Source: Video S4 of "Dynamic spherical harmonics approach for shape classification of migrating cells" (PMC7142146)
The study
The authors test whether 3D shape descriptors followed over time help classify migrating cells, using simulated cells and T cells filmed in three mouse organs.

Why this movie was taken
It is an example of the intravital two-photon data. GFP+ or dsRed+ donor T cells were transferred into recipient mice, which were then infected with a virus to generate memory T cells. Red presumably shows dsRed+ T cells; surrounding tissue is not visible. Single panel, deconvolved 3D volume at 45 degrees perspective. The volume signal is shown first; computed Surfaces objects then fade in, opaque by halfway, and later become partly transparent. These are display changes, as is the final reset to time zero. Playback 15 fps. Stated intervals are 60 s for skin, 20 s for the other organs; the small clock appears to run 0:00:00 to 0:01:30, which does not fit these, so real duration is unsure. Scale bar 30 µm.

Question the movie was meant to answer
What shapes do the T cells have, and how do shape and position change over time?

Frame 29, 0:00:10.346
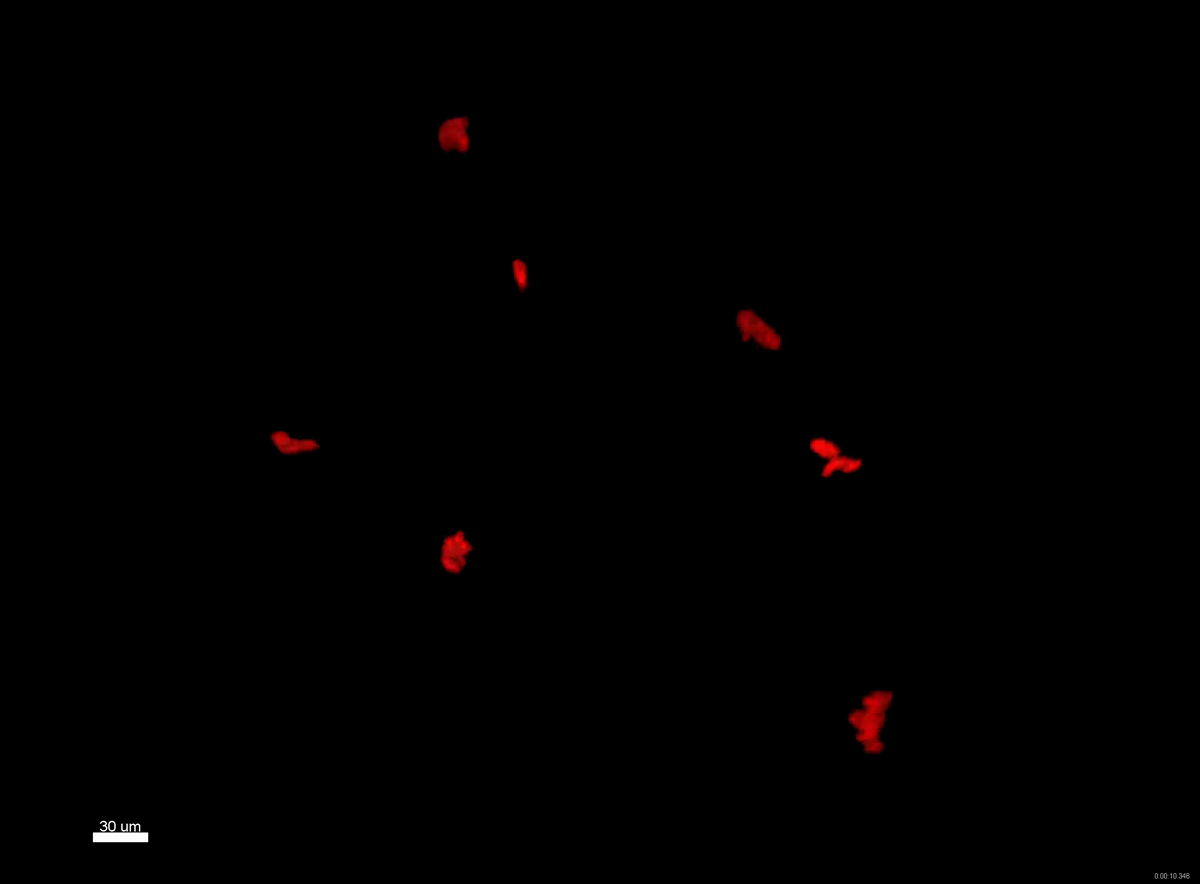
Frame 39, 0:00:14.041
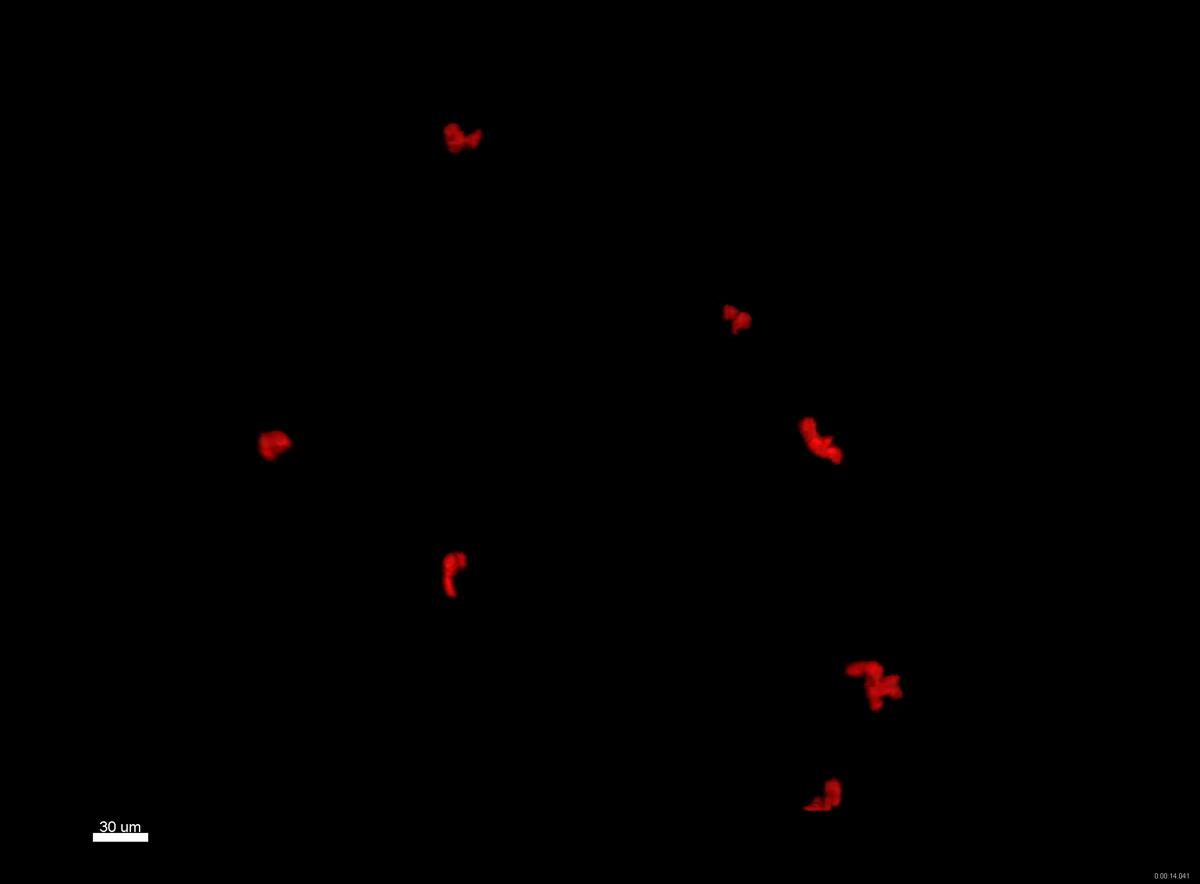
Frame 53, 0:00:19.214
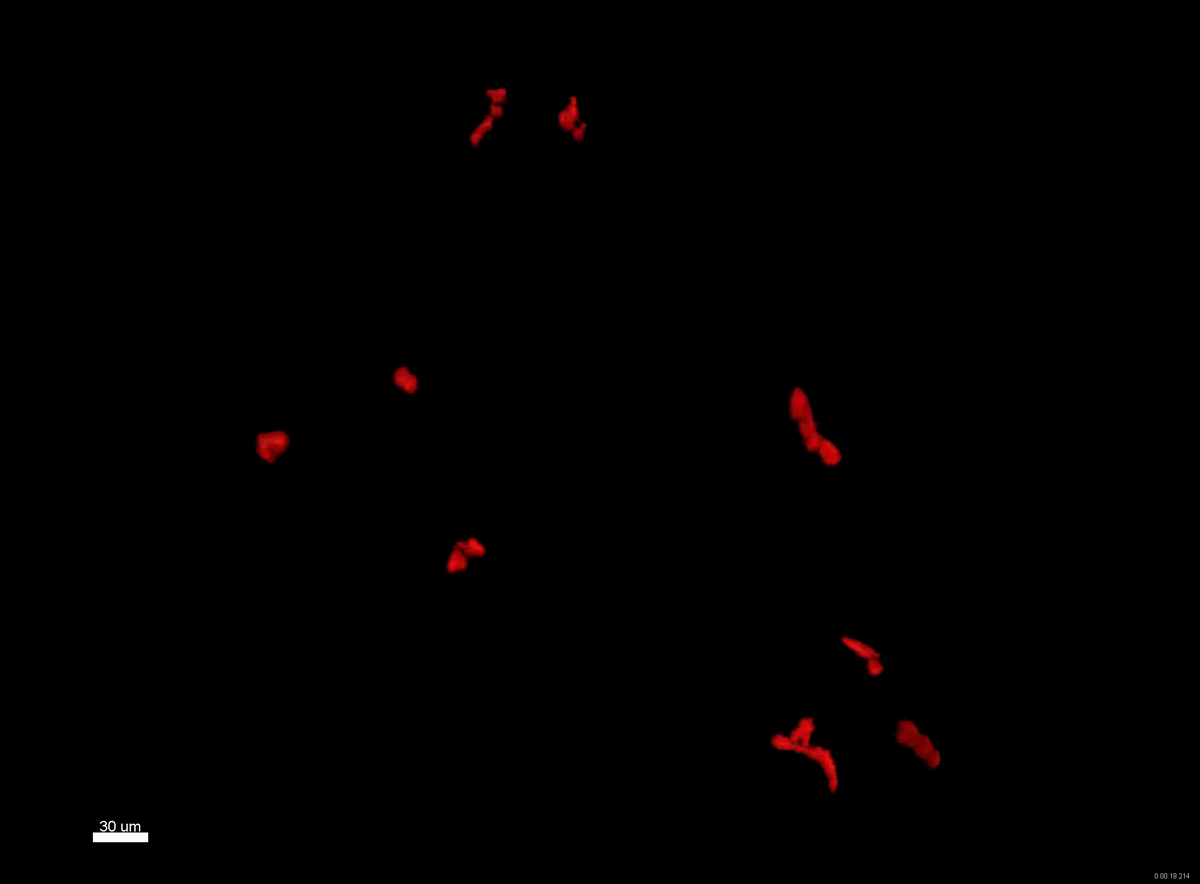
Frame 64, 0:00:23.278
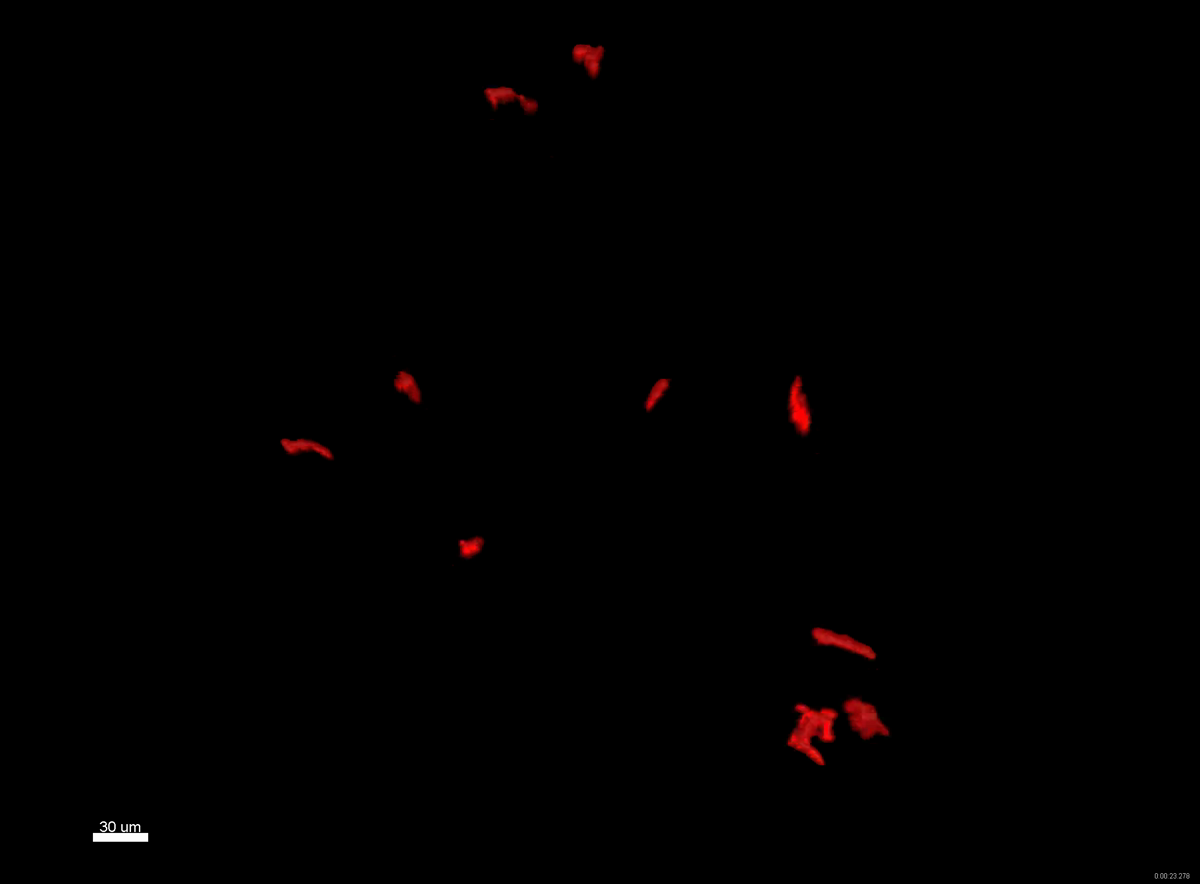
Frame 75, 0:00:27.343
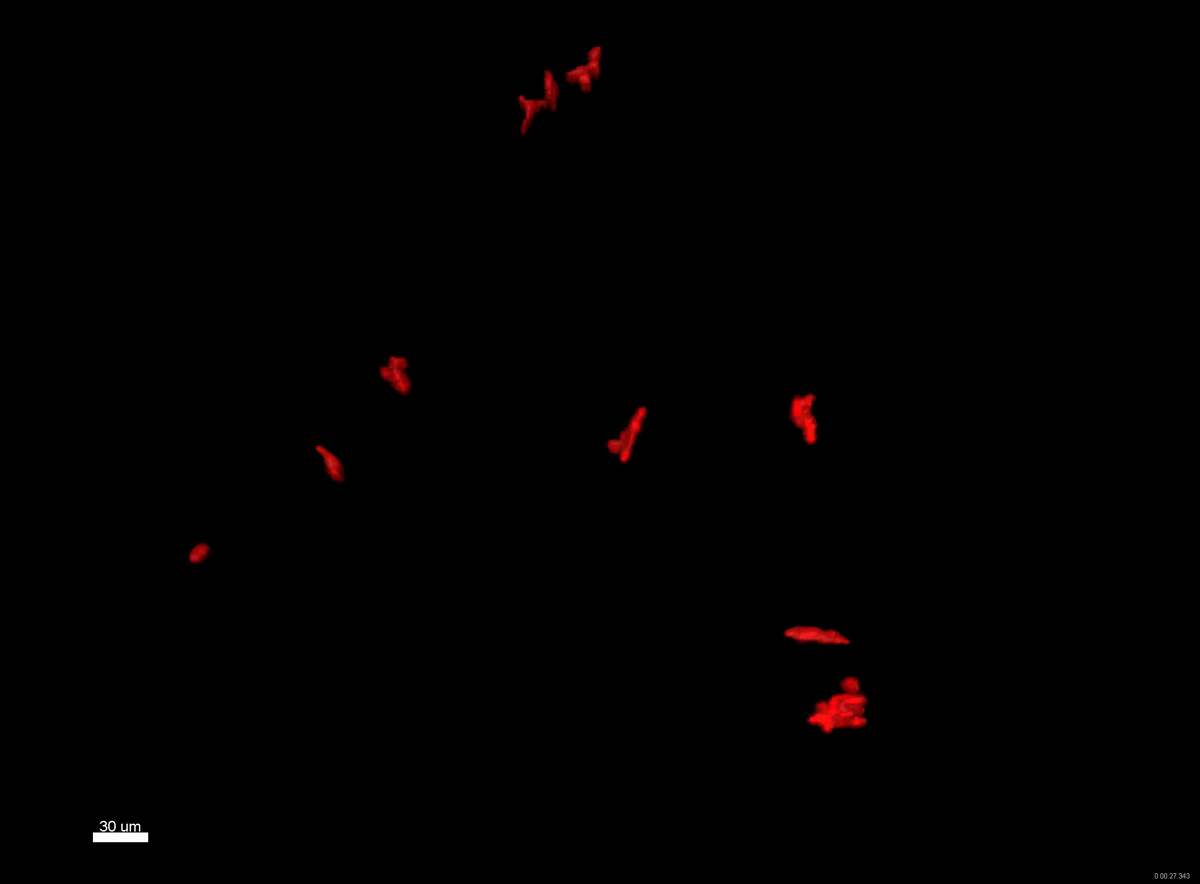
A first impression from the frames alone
The brightest cell also retraces its route, and its outgoing forms reappear in roughly reverse order. Seen: on the way out the cell is a short bent rod (frame 35), a bent two-part rod (39, 48), then a long bar (53, 62). On the way back it is again a bent two-part rod at nearly the same place (82, 85), then a bent rod overlapping the frame-35 position (96, 103). By eye, matching stages lie within a few micrometres to roughly 10 µm. The notes report replayed outlines for the arc-shaped cell and a repeated track for the smooth rod, but for this cell only its return. With three cells reversing on their own paths, shape may depend on location more than on a cell's migratory state. Inference: the tissue passage moulds the cell in both directions. That matters for the study, because a shape descriptor could then report the tissue rather than the type of migration.

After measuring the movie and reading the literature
T cell backs up; angle repeats, not shape
One immune cell in mouse tissue, most likely the salivary gland, moved along a curved path and backed out along about 30 micrometres of it, roughly its own length; it lay at the same angle at each place both ways, but its outline was not shown to repeat.

The direct test went against the finding's main point: once outlines are turned to a common axis, the outward forms do not come back in reverse order. The best outward match for successive return images drifts forwards in time (rho +0.72).

The movement itself is real. In one cell and one excursion, the centroid advances from about frame 28 to a turn at frame 65 and returns until about frame 102 within 3 um of its outward path. It then leaves by another way, more than 20 um off by frame 118. The shared stretch is about 31 um, roughly one cell length: a short reversal.

The tissue label needs changing. The other tissue files look like lymph node and skin, which leaves salivary gland; about 91 time points at 20 s make 30 min, inside the stated range. This is inference.

What repeats is angle. The cell lies along its path, within a median 6 degrees. Angle difference follows distance between positions (rho 0.88; none of 224 shifted pairings as strong). This produces the apparent replay in raw outlines, where overlap is 0.63 for near and 0.29 for far pairs. With rotation removed, overlap is 0.68 for the nearest pairs and 0.63-0.64 elsewhere, within the shift null (0.25-0.30). The measure does work: neighbouring images score 0.79. But the usable range is small, so a weak effect of place on form is not excluded. Length, area and circularity at ten matched places are uncorrelated, although eccentricity differs less there than in random pairs.

Counts in the main movie: angle repeats on revisits in four of four tracks, one with only six pairs; rotation-free outline clearly in one of four, this cell's own whole track (0.67 against 0.56). Skin: angle in one of two, outline in one of two. Lymph node: angle in none of three clearly, outline in one on four pairs. By eye, the arc-shaped cell does show a similar bent bar at frames 25, 112 and 150, which speaks against me.

For the study, the consequence suggested by the first reader does not follow from this cell: the descriptor is rotation-invariant, so repeated angle does not enter it. Whether tissue moulds form needs 3D stacks and labelled tissue. Cause of reversal, lane and depth are untested.

The source figures viewed show no such event. Nearest opened work is topography-guided gland T cells from the same group, and channel reversals in vitro. I judge this an ordinary reversal of an elongated cell.

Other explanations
1) Tissue moulds the cell's form both ways. For: raw overlap follows place (rho -0.75); whole-track 0.67 vs 0.56; one skin track 0.48 vs 0.26; by eye the arc-shaped cell shows a similar bent bar at f25, f112 and f150. Against: rotation-free order runs forwards; place effect inside null (p 0.25-0.30); length, area, circularity uncorrelated. The required tests (3D overlap, labelled tissue, other cells crossing the same volume) cannot be run on this file. 0.17.
2) A stretch and retraction around a fixed body. For: excursion only about one body length. Against: no pixel is occupied throughout f28-107, maximum 93%, 4 px above 90%. 0.07, overlapping with the best explanation.
3) Artefact (drift, replayed frames, display). Against: return images are not copies, drift correction was used, mask area steady through the f57-60 brightness step (1484, 1482 px). 0.04. Drift was not measured independently, since no tissue is visible.

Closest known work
Nearest: PMC7917134 (opened, passages; same group): salivary gland resident T cells move by continual shape change guided by topography. Same cell and organ; no position-matched reversal in the passages read. PMC4262208 (opened, passages): Dictyostelium in microchannels reverse on collision by switching the protruding end; same reversal, different cell, in vitro. PMC3112217 (opened, passages): epithelial, endothelial and cancer cells turn back in tapered channels. PMC3743839 (opened, passages): CD8 T cells patrol liver sinusoids; no retracing test seen. PMC7527534 (opened, passages): liver resident T cells crawl along sinusoids. PMC12759063 (opened, no match for reversal words). Left as new: one measured in vivo example in which angle, not outline, repeats by place.

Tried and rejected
Raw overlap alone (mixes angle with form; smooth series). One-way circular shift null (14 shifts) too coarse; replaced by 224 two-way shifts. First time-point list (101) split display changes; replaced by 91 even samples. Looser mirror-allowing version of the rotation-free measure gave the same pattern. Ten literature searches over titles and abstracts of open papers found no position-matched shape reversal in vivo; that is not proof of absence.

